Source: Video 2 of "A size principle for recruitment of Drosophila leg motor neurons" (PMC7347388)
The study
The authors use muscle calcium imaging, electrophysiology and behaviour in adult Drosophila to ask how identified motor neurons control flexion of the front-leg tibia at the femur-tibia joint.

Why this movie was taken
It introduces three tibia flexor motor neurons, labelled fast, intermediate and slow, then shows single trials from each. Anatomy slides: axon in the femur (green, biocytin fill; red, phalloidin, muscle; cyan, cuticle autofluorescence) and dendrites in the ventral nerve cord (VNC; white; scale bar 50 µm). Trials: a restrained female fly's tibia rests against a flexible force probe (about 0.22 µN per µm of displacement), shown with probe position, whole-cell voltage from the soma and, at least for the fast neuron, an extracellular leg recording (EMG). Fast (R81A07-Gal4, CsChrimson) and intermediate (R22A08-Gal4, Chrimson88) neurons are driven by red light flashes on the VNC, in trials with one or four spikes; the slow neuron (R35C09-Gal4) receives depolarising or hyperpolarising current. Filmed at 170 frames per second, played 3 times slower. Title and text slides are included; exact panel layout is unsure.

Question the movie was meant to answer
How do the tibia and probe move when the activity of each motor neuron is changed?

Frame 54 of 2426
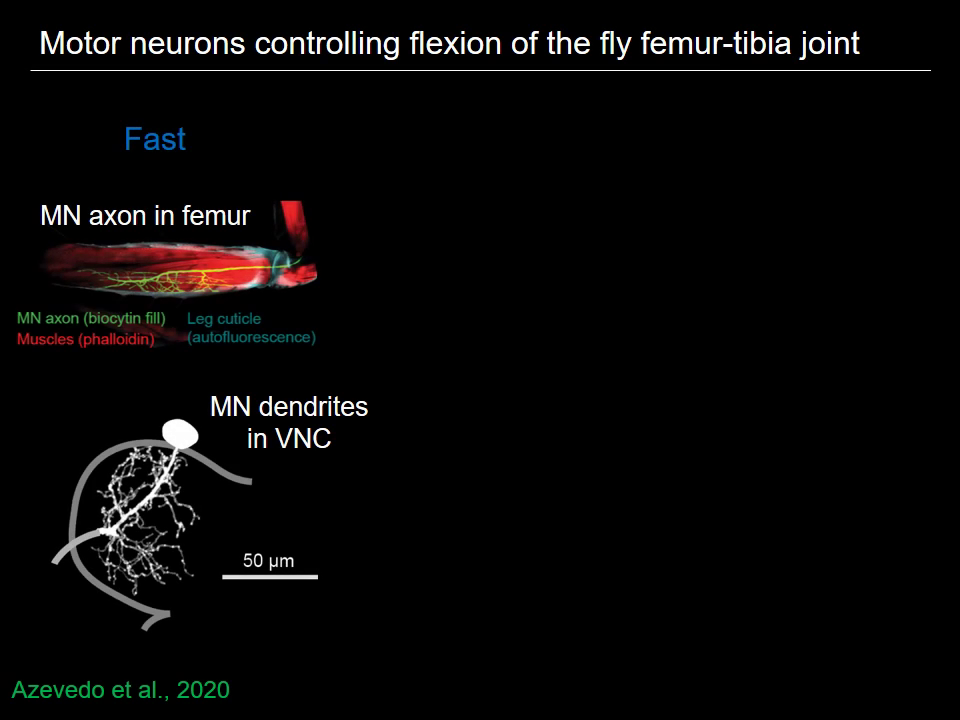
A fly bends its front-leg tibia when motor neurons in the ventral nerve cord (VNC) fire and excite flexor muscle fibres in the femur, which pull on the tibia across the femur-tibia joint. The fast neuron introduced here shows both ends of that pathway. Its large soma, nearly 20 µm across by the scale bar, sits at the edge of the outlined neuropil and sends in a thick neurite with a broad dendritic tree, where it would collect premotor and sensory synaptic input. Its biocytin-filled axon leaves the VNC and, in the femur, splits into many branches among phalloidin-labelled, actin-rich muscle fibres. One spike can therefore probably reach many fibres nearly together. In insects, motor neuron terminals release glutamate, and large neurons generally drive powerful, rapidly contracting fibres and are recruited after smaller ones.

The experiment will ask how much tibia movement and force a given change in activity buys: light-evoked spikes in the fast and intermediate neurons, injected current in the slow one, with the tibia pushing against a flexible probe.

For now only fixed anatomy of the fast neuron is shown; no leg, probe or voltage recording has appeared, so its branching suggests strong output but does not yet demonstrate it.

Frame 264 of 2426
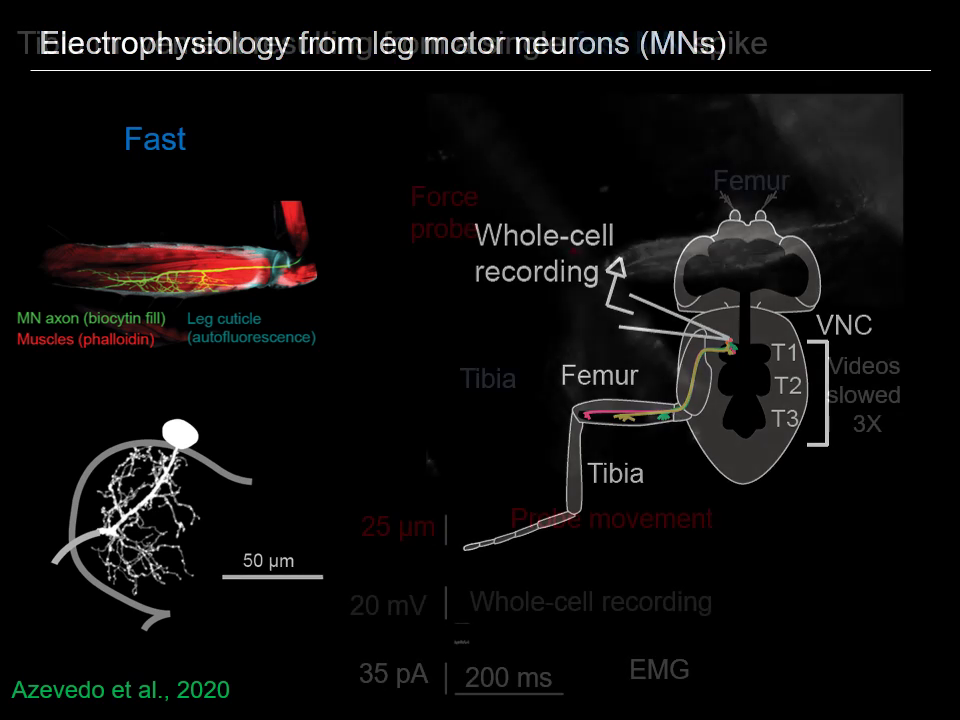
The tibia flexor pool divides one joint's control among motor neurons of different size and muscle territory. Beside the fast cell, the intermediate neuron has a smaller soma, about 12 µm in its longest direction, and the slow neuron's is smallest, roughly 8 µm across if the 50 µm bar applies to all three. Yet all three spread dendrites widely in the neuropil, so they could share premotor input. A smaller cell generally has higher input resistance, so the same synaptic current depolarises it more and recruits it earlier.

Their outputs differ too: the fast axon branches extensively, the intermediate axon has a sparser arbor in the proximal femur, and the slow axon ends in a small tuft near the distal tip, probably contacting few fibres and producing finer force.

The schematic places their somata in T1, the front-leg segment, where a whole-cell pipette reads voltage. The fast-neuron single-spike trial is only fading in, so no spike or tibia movement can be judged yet.

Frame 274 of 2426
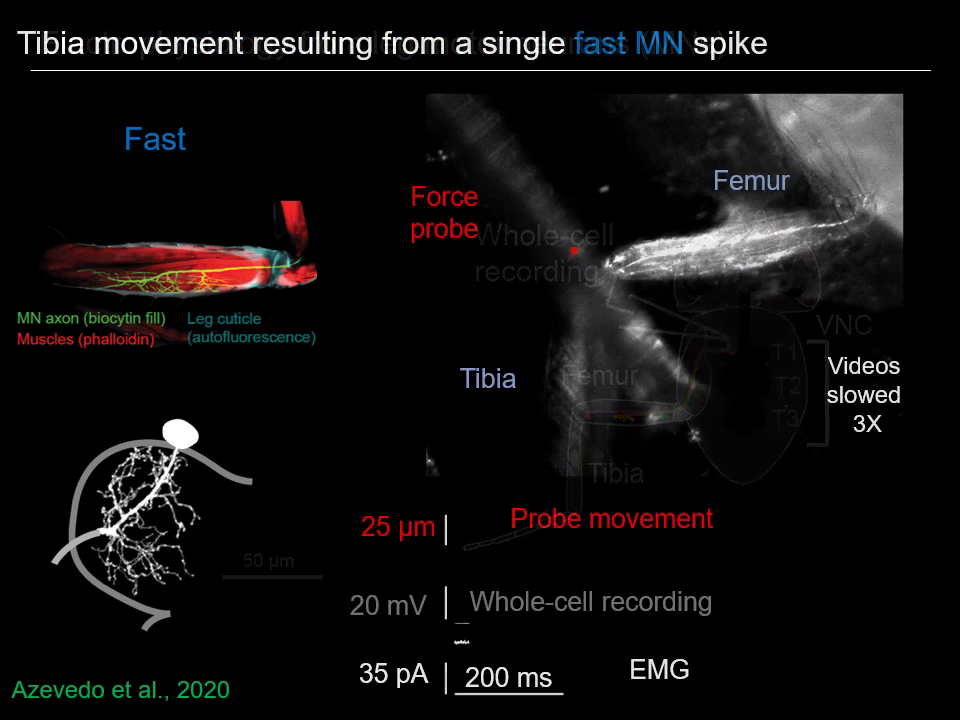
The leg is at its starting point for the fast-neuron trial, with no spike or flexion yet. The femur leads from the body to the femur-tibia joint, and the tibia beyond it can push on the probe, whose position is marked by a dot. The opening stretches of the whole-cell and EMG traces are short and flat. The femur's apparent brightening is the slide fading in, so it does not report muscle activation.

The three recordings will follow the motor command through successive steps. The soma of an insect motor neuron generally does not fire itself, so the whole-cell electrode probably sees a reduced echo of a spike started farther out along the neurite. The EMG should then catch activity in the leg, and the probe the resulting force. By the stated stiffness, 25 µm of probe movement equals about 5.5 µN, so one spike's mechanical effect can be measured against this quiet baseline.

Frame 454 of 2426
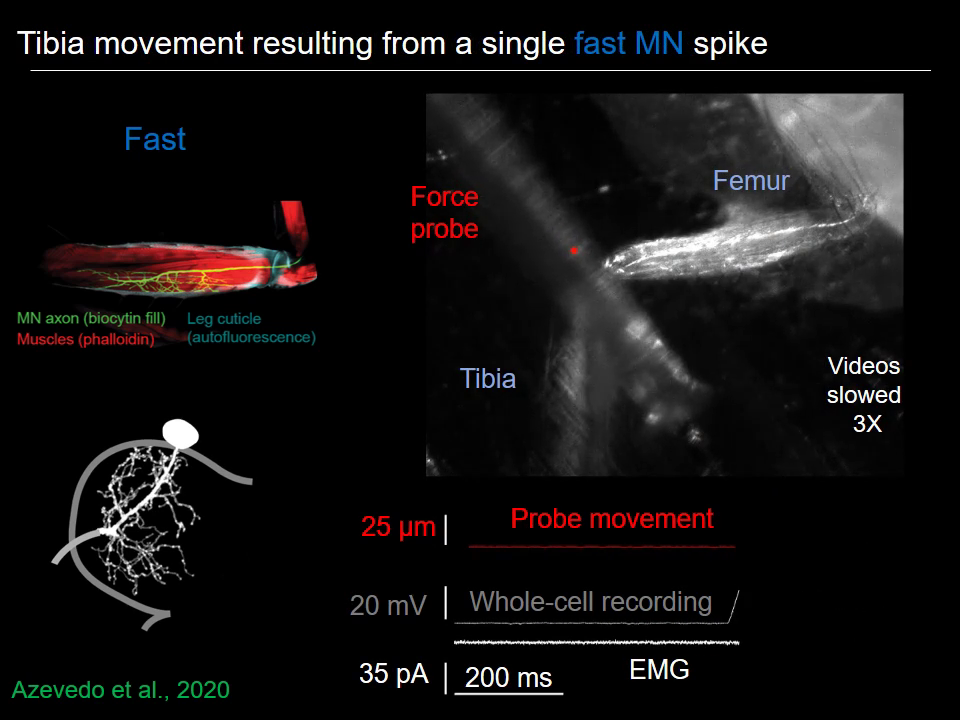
One fast-neuron spike is enough to make the flexor muscle twitch strongly. In the completed sweep, the soma depolarises by roughly 35 mV over about 30 ms, presumably because the light opens CsChrimson cation channels. Only after a short plateau does a sharp deflection of a few millivolts appear, together with a large EMG transient. That small size supports the earlier idea that the soma sees a reduced echo of a spike started farther out.

Within a few milliseconds the probe moves about 50 µm, or roughly 11-12 µN, peaking in about 15 ms and returning within some 40 ms more. Probably the spike releases glutamate across the wide axon arbor, fibres contract nearly together, and calcium reuptake plus the probe's spring ends the twitch. The soma stays depolarised as the probe returns, so force follows the spike rather than sustained voltage. The probe then rests almost 2 µm beyond its starting point, in the extension direction, perhaps because another flexor's tone has dropped or the joint has resettled.

The recorded neuron is not quite alone. A much smaller EMG unit appears about 6 ms before the large one, with no matching deflection in the soma, and other small units follow for up to 90 ms. Light or reflexes have probably brought in other motor neurons, though the probe does not move until the large unit fires.

The trial now appears to be replaying: voltage has risen about 20 mV while EMG and probe remain flat, showing that depolarisation before the spike produces no detectable movement.

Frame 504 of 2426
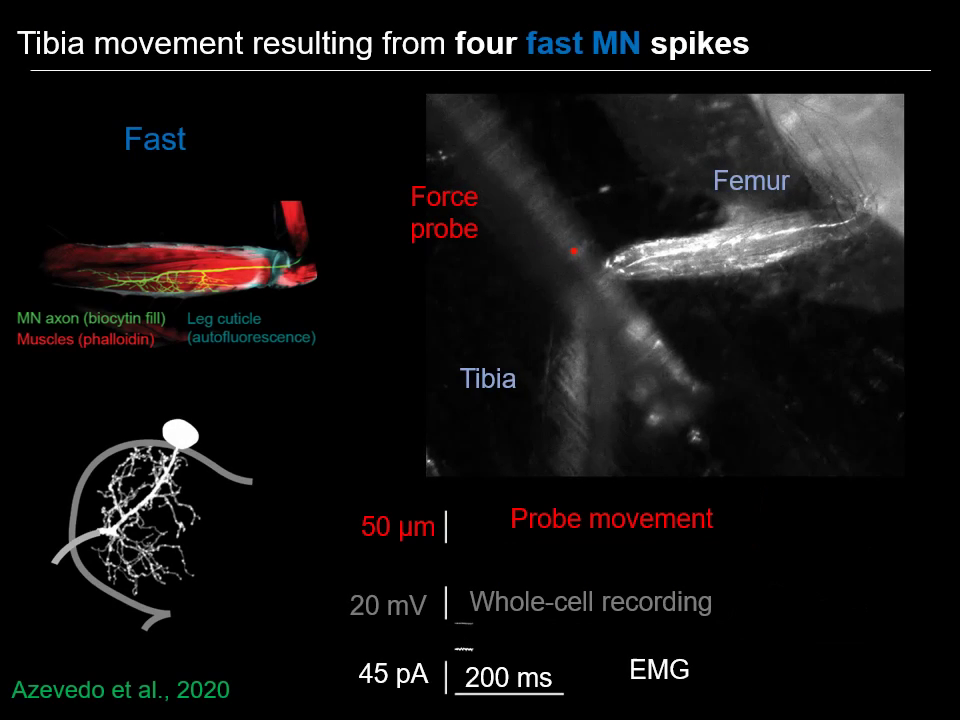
The fast motor neuron's twitch runs its full course as the single-spike sweep finishes replaying. The spike and its EMG transient precede a quick swing of the tibia toward the femur, carrying the probe with it. The joint then returns close to its starting position, while the soma is still about 10 mV above resting voltage some 200 ms later. The channel-driven depolarisation therefore decays far more slowly than the force, probably because it stays below spike threshold and sends no further command to the muscle. Because this is the same trial shown again, it adds no independent evidence of reliability.

The leg is now at rest for the four-spike trial, with the tibia back where it began and voltage and EMG still flat. Each twitch lasts about 55 ms, so spikes closer together than that could meet still-contracting fibres and sum their force. The probe scale is now 50 µm (about 11 µN), so trace heights cannot be compared directly with the single twitch.

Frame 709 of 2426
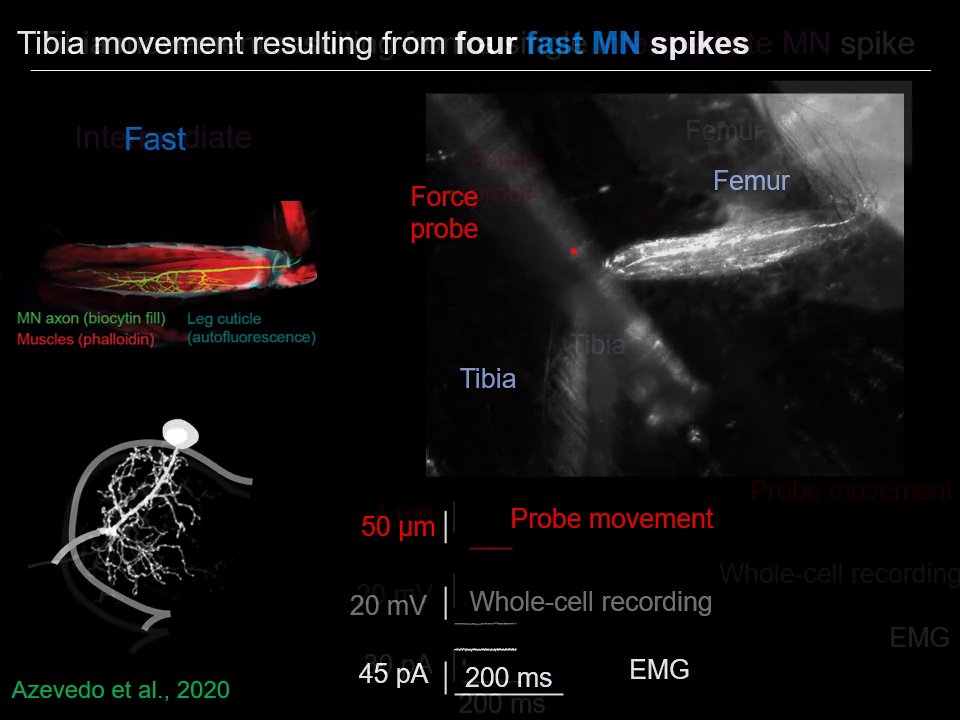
The fast motor neuron's twitches now fuse into one larger contraction, because each new spike reaches flexor fibres that have not yet relaxed. With the soma pushed some 35 mV above rest, four sharp deflections and large EMG transients come about 11, 11 and 18 ms apart, well inside the 55 ms twitch. The tibia swings toward the femur, and the probe climbs to nearly 100 µm (about 22 µN) within some 35 ms, without falling back between spikes. Probably each spike adds calcium faster than the fibres can pump it away.

The first three spikes bring almost all of this force. The probe has already levelled off when the fourth arrives, and that spike mainly holds the peak, with a slight second rise, for another 20 ms or so. The fibres then relax within about 50 ms, while the soma is still depolarised, and the probe again rests about 2 µm beyond baseline.

The peak is about twice the single twitch, so four spikes have not produced four times the force. Probe travel is an unlikely limit, since a fly pulling spontaneously in the study's companion recording moves the probe more than 300 µm. Calcium or cross-bridges may be nearing saturation, the joint may lose leverage as it flexes, or transmission may weaken, since the later EMG transients are smaller than the first.

The second burst is a replay of the same trial. The leg is back at baseline as the intermediate neuron's single-spike trial fades in.

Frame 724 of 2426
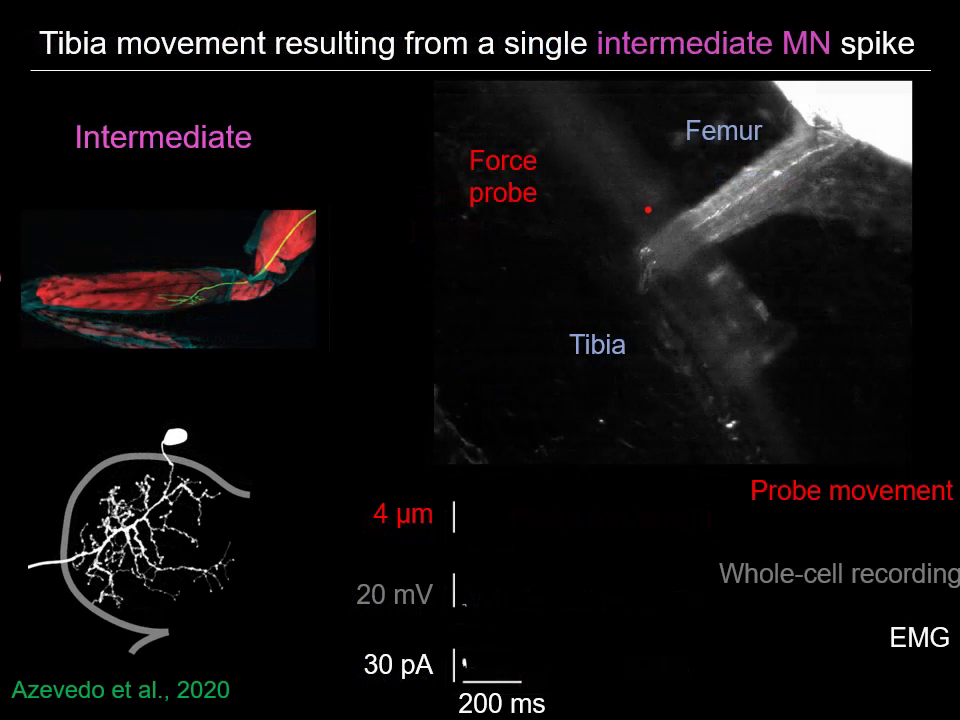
The intermediate neuron's leg is at rest before its single-spike trial, with no flexion or probe movement to report. The apparent swing of the femur is one trial dissolving into another: this leg sits at a different angle, and probably belongs to a different fly, since this neuron is driven through another Gal4 line and Chrimson88. The whole-cell and EMG traces hold only their first few milliseconds, and the small EMG mark looks like baseline noise rather than a spike.

The probe scale has dropped to 4 µm, about 0.9 µN, against the roughly 50 µm that one fast-neuron spike produced. The authors therefore expect a response of a few micrometres, perhaps tenfold weaker. That would fit the sparse axon arbor in the proximal femur, where a spike would probably recruit fewer or weaker fibres. Joint angle also sets muscle length and leverage, so the different posture could account for part of any force difference.

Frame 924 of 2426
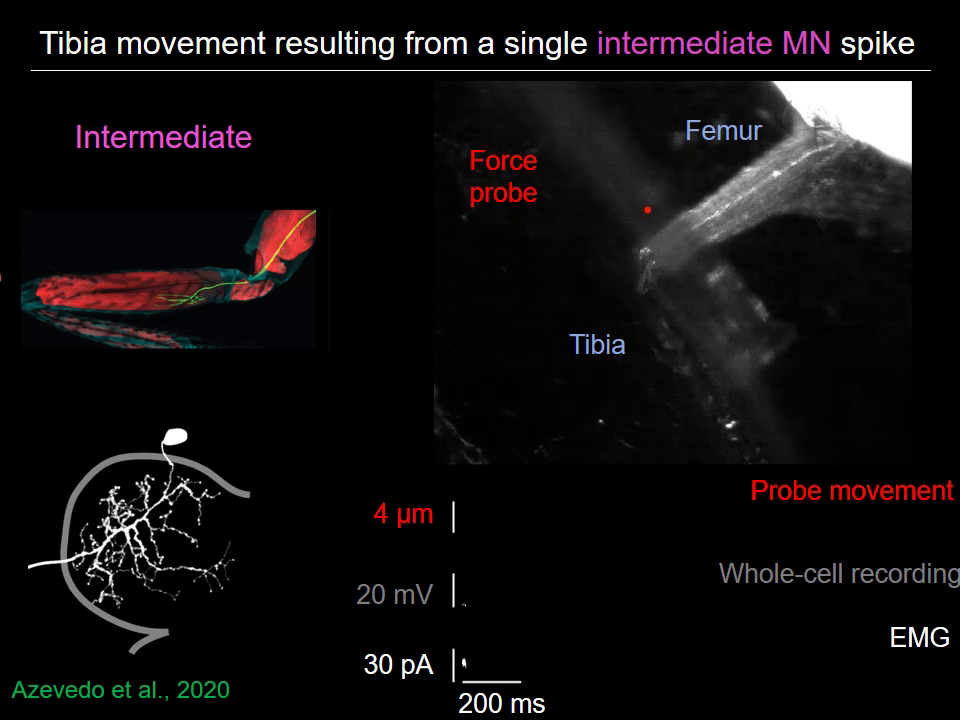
A single intermediate-neuron spike produces a small but fast flexor twitch, confirming the roughly tenfold weaker output suggested by the scale. The soma depolarises by nearly 30 mV, presumably through Chrimson88. After some 35 ms, a deflection of a few millivolts coincides with one EMG transient. The probe then moves about 4.5 µm (near 1 µN), against about 50 µm for the fast neuron, and returns within roughly 40 ms.

The force is therefore much smaller, but the twitch is not obviously slower. This fits the sparse axon arbor recruiting fewer or weaker fibres, although posture and fly also differ. Soma voltage decays over a few hundred milliseconds after the probe returns, so here too the spike, rather than lingering depolarisation, drives force.

The probe afterwards sits about 1 µm below baseline for roughly 200 ms, a shift toward extension like the one that followed the fast twitch. It is about three times the baseline jitter, so reduced flexor tone or a reflex is possible. The probe sinks by a similar amount near the end of the sweep with no spike at all, however, so spontaneous changes in tone or slow drift could also explain it. The leg is now back at rest with the traces reset, apparently for a replay.

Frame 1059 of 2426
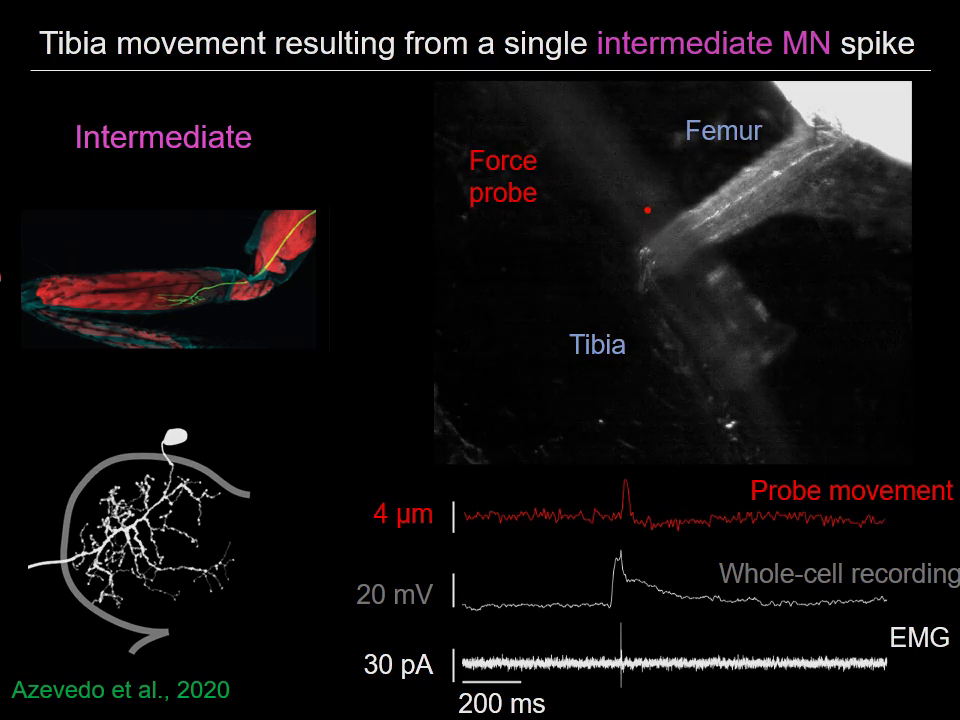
The intermediate neuron again converts one spike into a brief flexor pull of about 4.5 µm (near 1 µN). This appears to be the same trial replayed, so it shows nothing new about reliability. The probe stays at baseline while the soma depolarises, then peaks 15-20 ms after the lone EMG transient. That delay resembles the fast neuron's, so the two motor units seem to differ in force more than in speed. The tibia's swing is too small to see clearly by eye.

The soma repolarises in two steps: about 15 mV is lost almost immediately after the spike, and the rest fades over some 250 ms. Probably spike-activated potassium conductance and the end of the light flash produce the first step, and slow closure of Chrimson88 channels the second.

The probe's undershoot of about 1 µm holds for some 200 ms and is nearly gone by about 320 ms after the spike, so it is not a one-way drift. A brief drop in flexor tone or a proprioceptive resistance reflex could cause it; in Drosophila, central neurons that receive tibia-position signals can evoke postural leg movements (PMC7752136). The probe also wanders down by 0.6-1 µm late in the sweep, so the link to the spike stays uncertain.

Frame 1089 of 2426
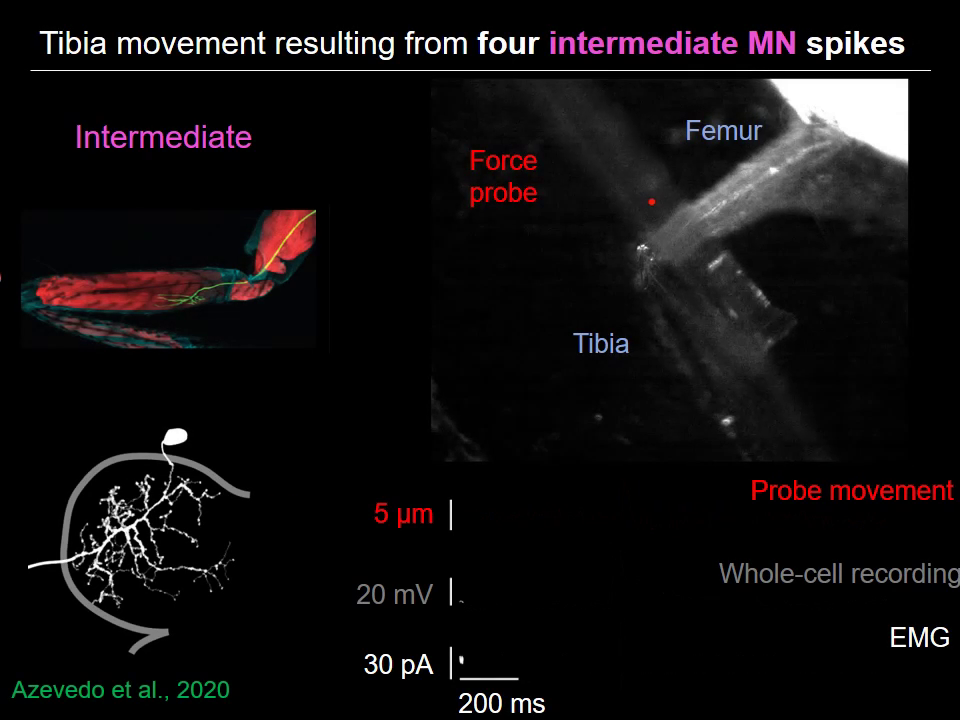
The intermediate neuron's leg is at rest before its four-spike trial. No burst, flexion or probe displacement has happened yet, and the whole-cell and EMG traces hold only their first few milliseconds. The femur, joint and tibia keep almost the same outline and landmarks as in the single-spike trial, so this is probably the same fly in nearly the same posture. That makes one spike versus four a cleaner comparison than intermediate versus fast.

A single twitch lasted about 40 ms, so spikes closer together than that should meet fibres that are still contracting. Simple addition would predict about 18 µm (4 µN), whereas the fast neuron's roughly twofold gain would predict about 9 µm. Such small movements would hardly alter joint leverage, so a shortfall here would point more toward the muscle, such as calcium or cross-bridge limits, than toward joint geometry. The new 5 µm bar (about 1.1 µN) suggests the response will still be far below the fast neuron's 100 µm.

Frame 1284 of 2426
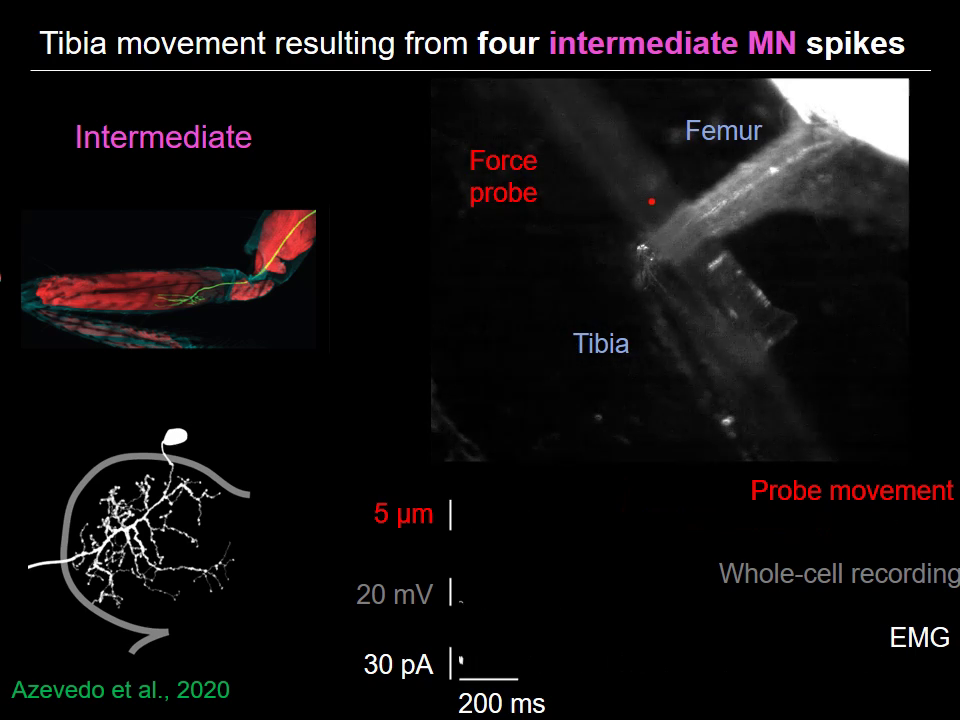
The intermediate neuron's spikes sum only partly: about 7 µm of probe movement (near 1.5 µN) against 4.5 µm for one spike. The soma depolarises by roughly 40 mV, steeply enough that firing starts within about 15 ms, probably under stronger Chrimson88 drive. The EMG shows two transients almost together, then others about 20 and 55 ms after the first, so intervals lengthen as the drive fades. The probe climbs to its peak some 35-40 ms after the first transient, then drops, and the last spike seems only to leave a shoulder near 2 µm.

The response falls short of even the 9 µm predicted by twofold gain. The late spike missed the peak, while the earliest pair may have met calcium or cross-bridge limits; joint leverage hardly changes.

The probe then stays about 1 µm below baseline for the rest of the sweep, roughly 800 ms. A lasting change in flexor tone or a reflex could do this, though slow drift or resettling of the tibia remains possible. The leg is now back at rest, apparently for a replay.

